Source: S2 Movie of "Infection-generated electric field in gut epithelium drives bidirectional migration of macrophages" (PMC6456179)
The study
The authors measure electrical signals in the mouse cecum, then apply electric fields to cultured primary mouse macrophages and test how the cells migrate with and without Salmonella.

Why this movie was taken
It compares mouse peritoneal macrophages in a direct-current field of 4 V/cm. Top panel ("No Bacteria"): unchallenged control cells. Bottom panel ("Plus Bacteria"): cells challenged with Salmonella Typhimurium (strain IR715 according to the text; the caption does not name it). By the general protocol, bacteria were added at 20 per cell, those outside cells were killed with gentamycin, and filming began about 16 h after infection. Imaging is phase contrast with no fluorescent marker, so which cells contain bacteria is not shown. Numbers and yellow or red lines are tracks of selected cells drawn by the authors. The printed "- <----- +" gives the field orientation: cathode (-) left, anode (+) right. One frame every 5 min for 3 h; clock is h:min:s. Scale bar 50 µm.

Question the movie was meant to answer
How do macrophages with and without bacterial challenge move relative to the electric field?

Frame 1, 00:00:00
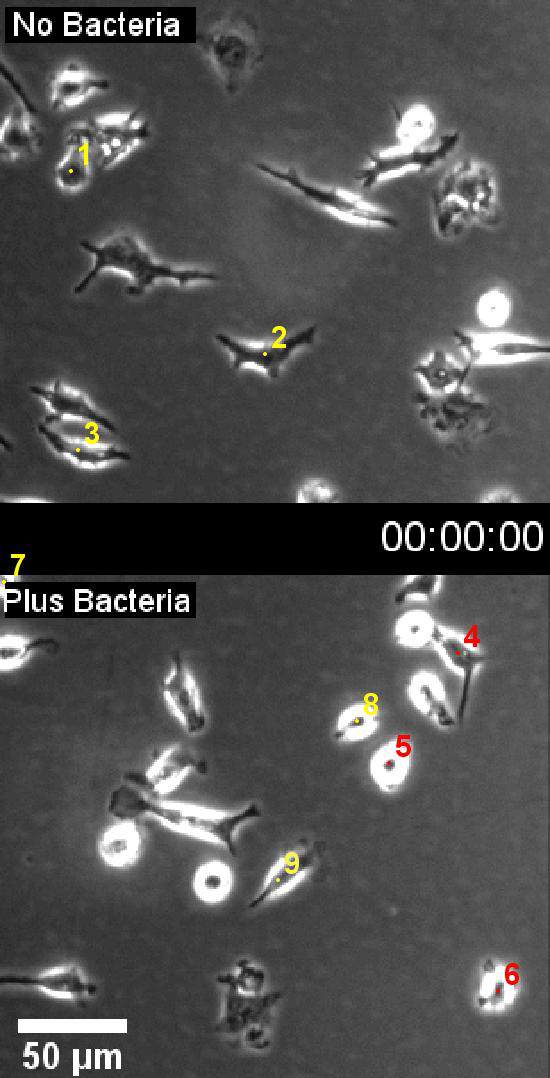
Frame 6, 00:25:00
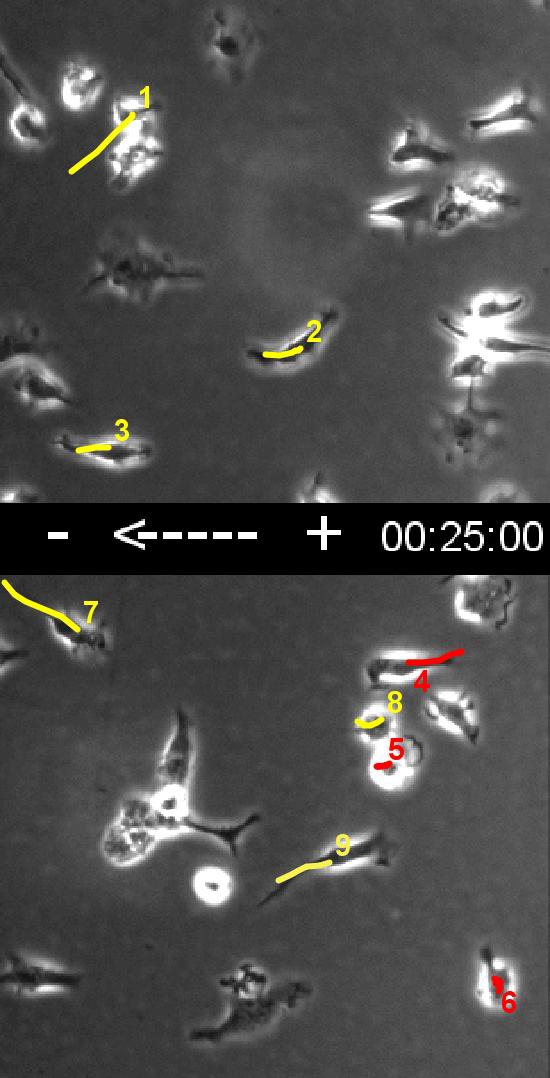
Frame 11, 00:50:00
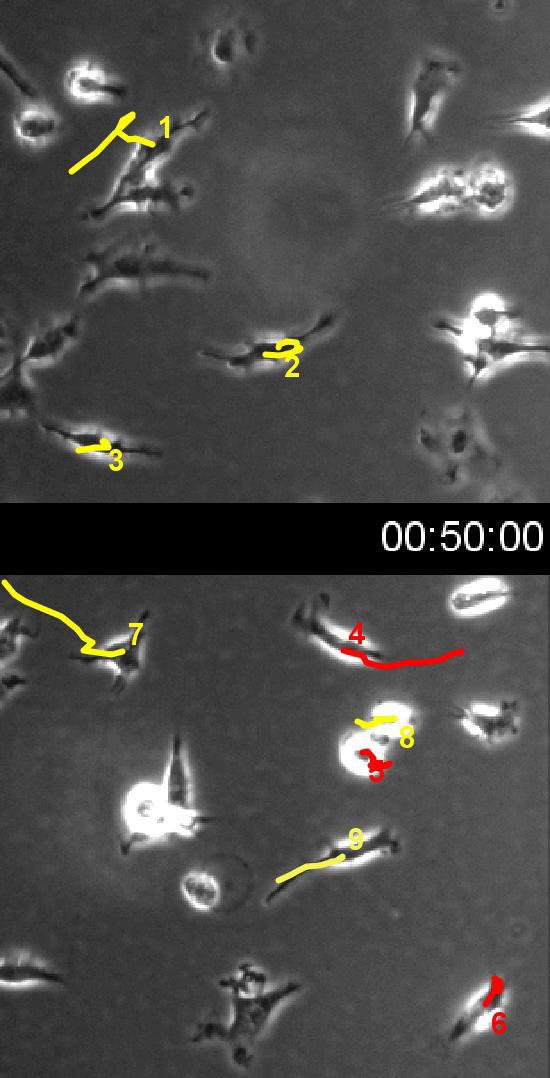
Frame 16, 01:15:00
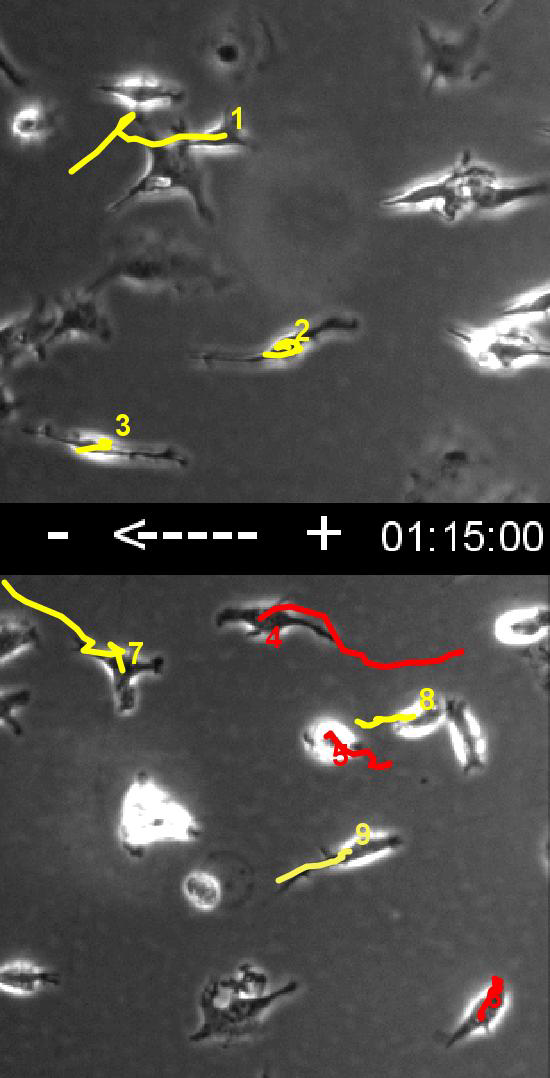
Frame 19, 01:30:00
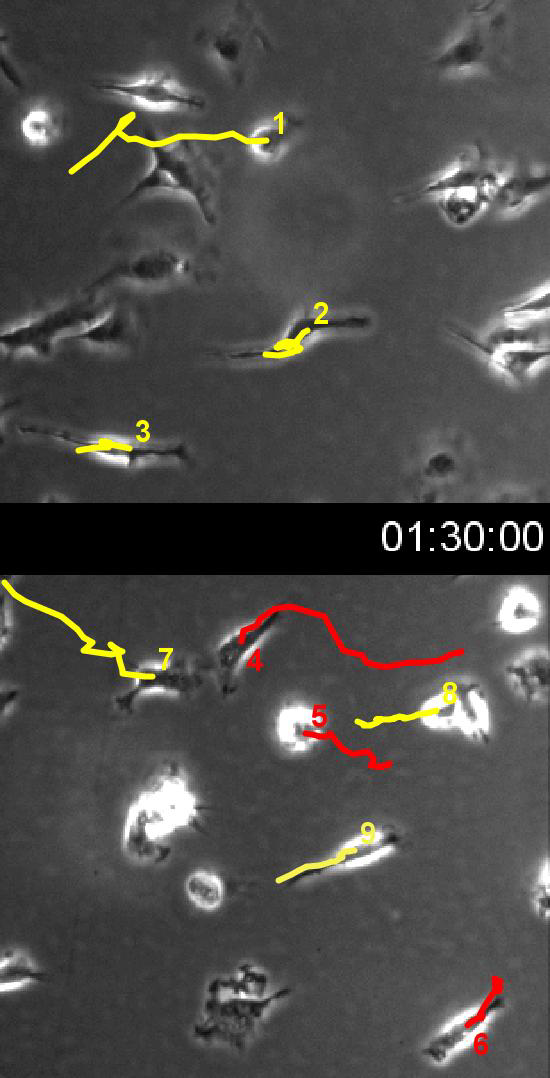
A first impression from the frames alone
Touching challenged macrophages separate in opposite directions, and cell 5's protrusion side changes with the position of its partner. Seen: cell 8 begins on the cathodal side of cell 5. At 00:25, with the two touching, 5 shows a small ruffle on its anodal side, away from 8. The cells slide past each other by about 00:50. Once 8 is on the anodal side, 5 spreads a thin cathodal lamella (about 01:00-01:10) and keeps going cathodally, while 8 goes anodally. Cell 4 and its neighbour also touch at the start and separate in opposite directions by 00:25. Established: contact inhibition of locomotion can place new protrusions opposite a contact. Inference: contact may help decide which way an infected-population cell goes, or lock in a weak field bias. The side swap itself argues against pure repulsion, because each cell first moved past the other, as expected if each has its own directional bias. The notes treat the split as a field response and do not link protrusion side to partner side.

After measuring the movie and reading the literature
Touching macrophages slide past and part, cause untested
Two bacteria-challenged macrophages that touch end up moving opposite ways in an electric field, but two cells never seen touching a neighbour split the same way and one head-on pair simply passed, so contact is not needed to explain it, though an effect on where one cell protrudes cannot be excluded.

The first reader saw challenged macrophages touch and leave in opposite directions, and proposed that contact helps choose the direction or the side of protrusion. The decisive test cannot be run here: it needs labelled bacteria and challenged cells filmed with and without the field, alone and in contact.

The separation is real. Drift is small. Cell 8 starts about 14 µm on the cathodal side of cell 5, passes above it, and leaves anodally while cell 5 goes cathodally. Cell 4 parts from two neighbours in the same way. All three pairs swap sides first.

The protrusion evidence is mixed. A ruffle index for cell 5 agrees with the first reader in 6 of 7 strong frames with the partner to one side: away from it. These frames form about two episodes in one cell. The switch to the cathodal side comes at 00:30, not 01:00, with cell 8 nearly perpendicular to the field. After cell 8 has gone, cell 5 is still cathodal in 8 of 9 strong frames, so its later lamella needs no partner. It flips once more with no neighbour touching (frames 21-22), then extends toward cell 7. The three early anodal ruffles are the part that contact would explain better than a fixed heading; a cell not yet polarised would explain them too.

For net direction, contact is not needed. Two of two tracked cells never seen touching a neighbour still split, cell 6 about 31 µm cathodally and cell 9 about 37 µm anodally, though cell 9 sometimes lies within a few µm of other material. In the one head-on meeting, cell 4 passes cell 7 and keeps going, while cell 7 stalls. Pairs noticed because they parted must diverge.

In S3, near neighbours gave no resolved partner effect: wild-type panel -0.7 µm/h [-3.1, 1.9], 61 tracks. An added 5 µm/h repulsion was recovered in three of four panels. Weaker or brief effects remain possible; estimates were slightly negative in three panels.

My reading, about 70%, is that opposite-heading cells pass each other. That infection state sets each heading is the paper's claim, not visible in S2. The paper already plots the split, 41% cathodal and 59% anodal, with cathodal bias in Salmonella-containing cells. I found no contact analysis there. The nearest opened paper shows an electric field altering contact responses in corneal cells. Only an untested, one-pair effect on protrusion remains as new.

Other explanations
1. Contact biases protrusion or timing on top of a cell's own heading (about 20%). For: the 6 of 7 count and early anodal ruffles; cell 7 stalls; slightly negative S3 coefficients. Against: the switch at frames 6-7 with the partner perpendicular; flip at 21-22 without a partner; extension toward cell 7. An early-time effect (cell not yet polarised soon after field onset) explains the same early ruffles; onset time in S2 is not stated.
2. Contact inhibition sets the net direction (about 5%). For: 3 of 3 quoted pairs diverge. Against: all 3 swap first; 2 of 2 untouched cells split; cell 4 passes cell 7. Cell 8 moves into its anodal neighbours and stays, cell 5 moves into cell 7.
3. Selection: pairs noticed because they touched and separated must diverge. Contributes to the impression; logical point, compatible with all others.
4. Drift, splicing, passive flow or label artefact (about 5% or less). Drift and repeats excluded for the separation by a check and by opposite motions in one frame; labels and halo do affect the protrusion score.

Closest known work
Nearest opened: PMC12044391, human corneal epithelial cells: the field changes contact inhibition of locomotion and alignment, and an external cue may override contact responses. Same question; differs in cell type, no infection, no two-way population.
PMC6456179 (source, opened): same movie, reports the two-way split; no contact analysis found.
PMC4761371 (opened in passages): review; haemocyte contact inhibition; in a chemoattractant gradient colliding cells more often repolarise toward the attractant even if not away from contact (cites Lin 2015, not opened).
PMC2913244 (opened in passages): neural crest; contact places protrusions, Sdf1 stabilises them; nearest precedent for contact plus cue.
PMC8321020 (opened in passages): contact repulsion in Drosophila macrophages, no field or infection.
PMC4398973 and PMC11021425: search abstracts only.
Left as new: only an untested possibility that contact shifts protrusion side or timing in a mixed infected macrophage population under a field, resting on one cell pair.

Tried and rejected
- Automatic S2 cell tracks had many background detections (a check picture); their statistics (challenged near pairs b 1.6 [-1.3, 4.1]) were discarded.
- Track-tip values are approximate where labels cross; the first box for cell 5 missed its track and was redone.
- S3 isolated comparison impossible (0-4 samples).
- First seven S3 frames are static or nearly so; six were dropped.
- Automatic protrusion index: cell centres placed by hand, thresholds not pre-set, overlays masked; frame 11 probably contaminated by cell 8.
- Automatic isolation gap failed in 3 frames of cell 9 (components of thousands of µm²).
- Searches found only the source for infected macrophages in a field and no infected-macrophage contact repulsion.

